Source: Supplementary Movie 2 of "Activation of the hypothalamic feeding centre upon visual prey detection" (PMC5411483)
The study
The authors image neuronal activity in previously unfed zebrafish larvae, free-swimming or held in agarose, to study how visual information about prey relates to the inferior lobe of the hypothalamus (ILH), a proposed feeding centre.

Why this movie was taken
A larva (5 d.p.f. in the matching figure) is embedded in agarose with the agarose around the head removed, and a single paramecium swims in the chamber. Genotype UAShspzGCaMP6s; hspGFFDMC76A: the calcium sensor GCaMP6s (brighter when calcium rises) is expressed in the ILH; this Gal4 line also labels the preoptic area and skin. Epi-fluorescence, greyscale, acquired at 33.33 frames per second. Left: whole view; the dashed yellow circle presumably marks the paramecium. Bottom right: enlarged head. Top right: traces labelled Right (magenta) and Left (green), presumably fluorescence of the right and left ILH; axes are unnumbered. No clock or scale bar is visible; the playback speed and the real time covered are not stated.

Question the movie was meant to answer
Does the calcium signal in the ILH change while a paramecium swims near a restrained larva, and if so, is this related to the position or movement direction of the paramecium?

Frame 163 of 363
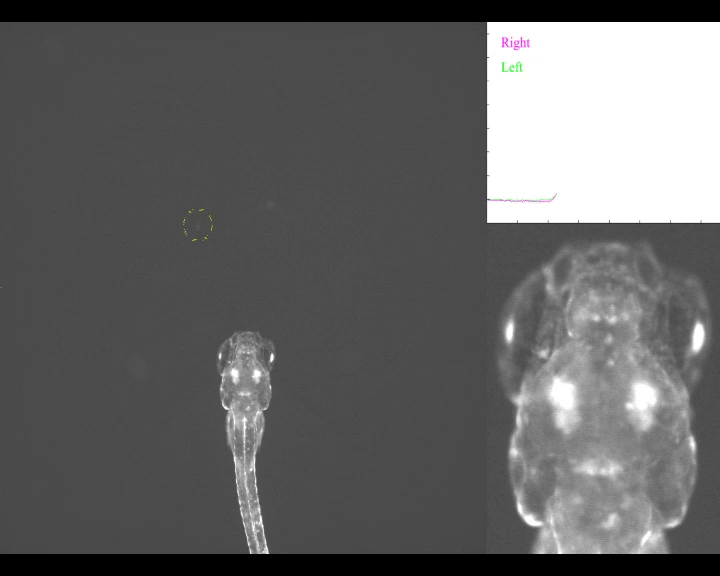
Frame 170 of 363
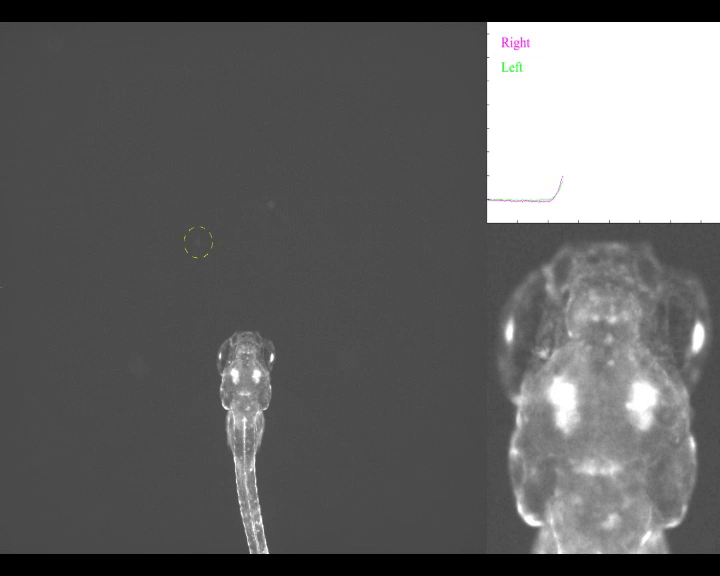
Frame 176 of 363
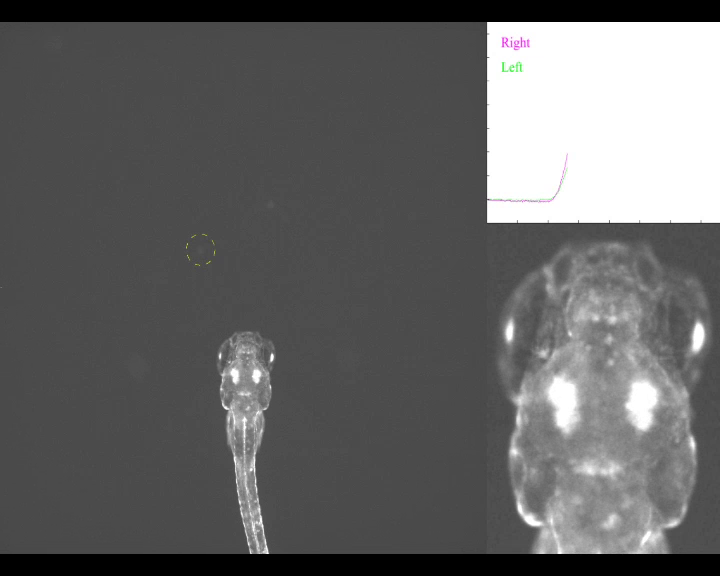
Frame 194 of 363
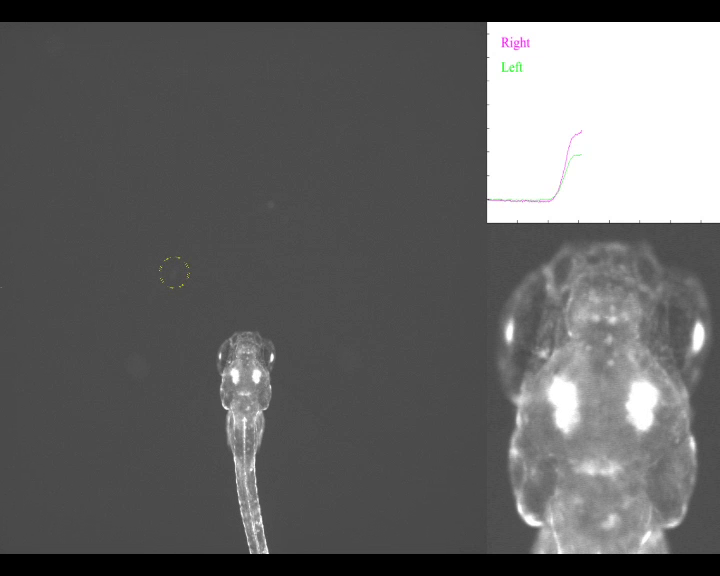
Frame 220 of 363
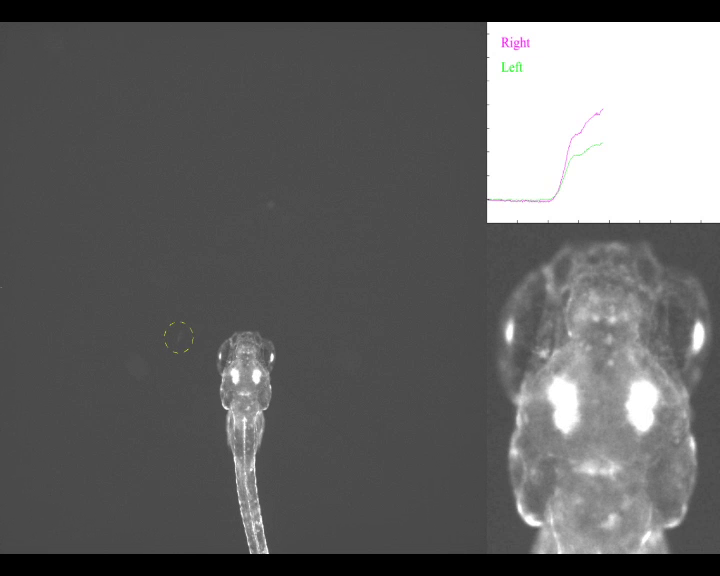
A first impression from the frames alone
ILH trace slope may follow prey speed at a short lag, linking the pauses, second climb, peak and shoulders. Coarse positions of the marked prey on the contact sheets suggest a repeated pairing. Prey slows around 176-187, and both traces bend over near 190-197. It speeds up again around 187-218, and the second climb follows. It almost stops beside the head around 226-238, and the traces turn down. It swims off again from about 249, and the fall pauses around 260-275. It is fast again around 290-311, close to the late right-sided shoulder. The notes explain these steps one by one with bearing, distance or adaptation. A single drive set by prey speed, filtered by slow GCaMP6s and scaled by distance or direction, could explain most of them. Fast prey far ahead gave no response, so speed would have to act only inside a distance or bearing gate. This is one pass with few independent events, so chance alignment is possible.

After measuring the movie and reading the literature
Prey speed does not explain feeding-centre signal steps
In one filmed pass of a paramecium past one restrained fish larva, the first five bends in the right feeding-centre calcium trace follow the prey's slow and fast spells by a fraction of a second, but the match breaks down afterwards, does no better than shuffled prey speeds, and was not seen in the one other restrained-larva movie of the same brain area.

What could not be tested comes first: there is one pass by one prey past one larva, and no stop-and-go stimulus at fixed distance. The cause of each step in the trace is therefore untested.

A paramecium swims towards a restrained larva, lingers on its left and leaves, while both inferior lobes of the hypothalamus brighten. The first reader suggested that the steps in this signal echo the prey's stops and starts. I tracked the prey in every data frame and digitised the plotted traces.

Part of the observation is there. The prey nearly stops at frame 178 and both traces bend at 190-191; it speeds up at 188 and the right trace climbs again at 198; it almost stops at 231 and the steepest fall is at 236-238. In all, 5 of 10 speed extremes from 178 to 305 are followed within 7-16 frames. Then the order breaks: slope changes at 260 and 274 come before speed changes at 265 and 278, and the speed peak at 305 has no partner. The steepest rise occurs while the prey is almost motionless.

The proposed drive fails the tests available. Deconvolved activity follows speed no better than it follows shifted or reversed tracks (p 0.56-0.80). Multiplying a position gate by speed does not improve the left fit, and improves the right only as much as 18 of 20 shuffled records do. The same fit recovered the exponent in 3 of 3 synthetic traces.

It was seen in 0 of 1 other inferior-lobe movies. In S9 the prey slows at 267 and is fast at 288, within 130-160 px, yet the lobes stay flat until about 308 and then rise once, as prey crosses in front. The prey is also fast during that rise, so S9 does not exclude speed as a permissive factor. Pretectal movies S4 and S5 are a weak test.

A more ordinary account is inferred, not shown. The signal starts as prey enters the region ahead that the paper maps and turns down with prey about 80 degrees to the side, where Supplementary Fig. 4 shows almost no drive. A gate with adaptation and slow sensor decay reproduces most of the right trace. Against it, adaptation does not help the left fit, parameters sit at unrealistic bounds, and smooth gates do not predict the small bends. One confound was missed: both eyes flick at 223-226, apparently away from the prey, just after the maximum at 222; a single event.

The paper plots position dependence in the lobes and speed tuning only in the pretectum (Fig. 2h); PMC4281881 shows speed tuning in AF7. I judge the speed account most likely a chance alignment of few events.

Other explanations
1) Speed drive inside a gate, as proposed. For: 5 early alternating extremes at lags of 7-16 frames; synthetic speed-gated traces have slope peaks at 171-176 and 199-201 and a trough at 189-190, close to the real 176, 198 and 190; a trough at 241-244 is near the real 238. Against: the same synthetic traces put the late peak at 280-283, not 260 and 291; shuffles fit as well; S9. About 8%.
2) Eye movement. A brisk eye movement occurs at frames 223-226 (change 3.2 against median 1.9, left; 2.65 against 1.38, right; body nearly unchanged, 2.21 against 1.99), read from difference images as both eyes rotating rightward, away from the prey, not convergence. For: it coincides with the turn-down, and would move the prey further into the left periphery. Against: 1 event; the maximum (222) is a frame or so earlier; it does not explain 190, 260 or 291; the authors' 11-point average blurs timing. About 15% as contributor to the turn-down.
3) Approach (distance falling). Highest correlations (deconvolved, 163-312: right 0.75-0.80, left 0.76-0.84, lags 9-15), but p 0.14-0.23. Not separable from position in one pass; about 15%.
4) Angular speed: p 0.38-0.58 over 163-312, deconvolved; near zero during the steepest rise. Under 5% as main drive.
5) Bursts within the lobe or its inputs, unrelated to prey motion. For: pretectal traces in S4 and S5 also have shoulders or double humps with prey speed mostly 4-5 px/frame, and one S5 hump (about 710) comes after the marked prey has left. Against: small speed dips do lie near some of them (S4 to 4.0 at frame 153; S5 to 3.0 at 657), and it is another area. About 10-15%.
6) Movement or focus artefact: unlikely for the main rise (shift 0.1 px or less); the small jump at 218-222 is close to the eye movement and could be slight.

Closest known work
PMC5411483 (source, opened; the nearest): same movie, ILH position gate, pretectal speed tuning with moving spots; differs in having no within-pass speed tracking in the ILH. PMC4281881 (passages opened): AF7 retinal axons and prey-capture behaviour tuned to dot speed, best at 90 deg/s, little below 12 or above 360 deg/s; across trials, not in the ILH. PMC4386024 (passages opened): hunting and tectal responses depend on size, speed and contrast, the speed interaction term being the smallest; not ILH. PMC6799978 (abstract only): lateral hypothalamus responds to food cues and hunger state. PMC13766609 (abstract only): saccadic suppression in zebrafish, relevant only to the eye-movement rival. Left as new: nothing supported; only an untested five-pair alignment in one approach.

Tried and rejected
Slope and deconvolved activity against speed, angular speed and approach rate, three windows, lags -10 to 40, shifted and reversed surrogates: nothing below p = 0.13. A first model fit got stuck in poor optima and was replaced by checks. Lobe pixel brightness rejected because of display saturation. Whole-head motion rejected. The right-eye spot tracker failed (empty plot); difference images were used instead. Trace digitising in S4/S5 is coarse and was used only for shape; S9 is pseudo-coloured, regions were placed by eye and no surrogate test was run there. Playback at 25 frames/s is inferred from tick spacing (37.6 frames = 50 camera frames), not stated, so lags are in movie frames.

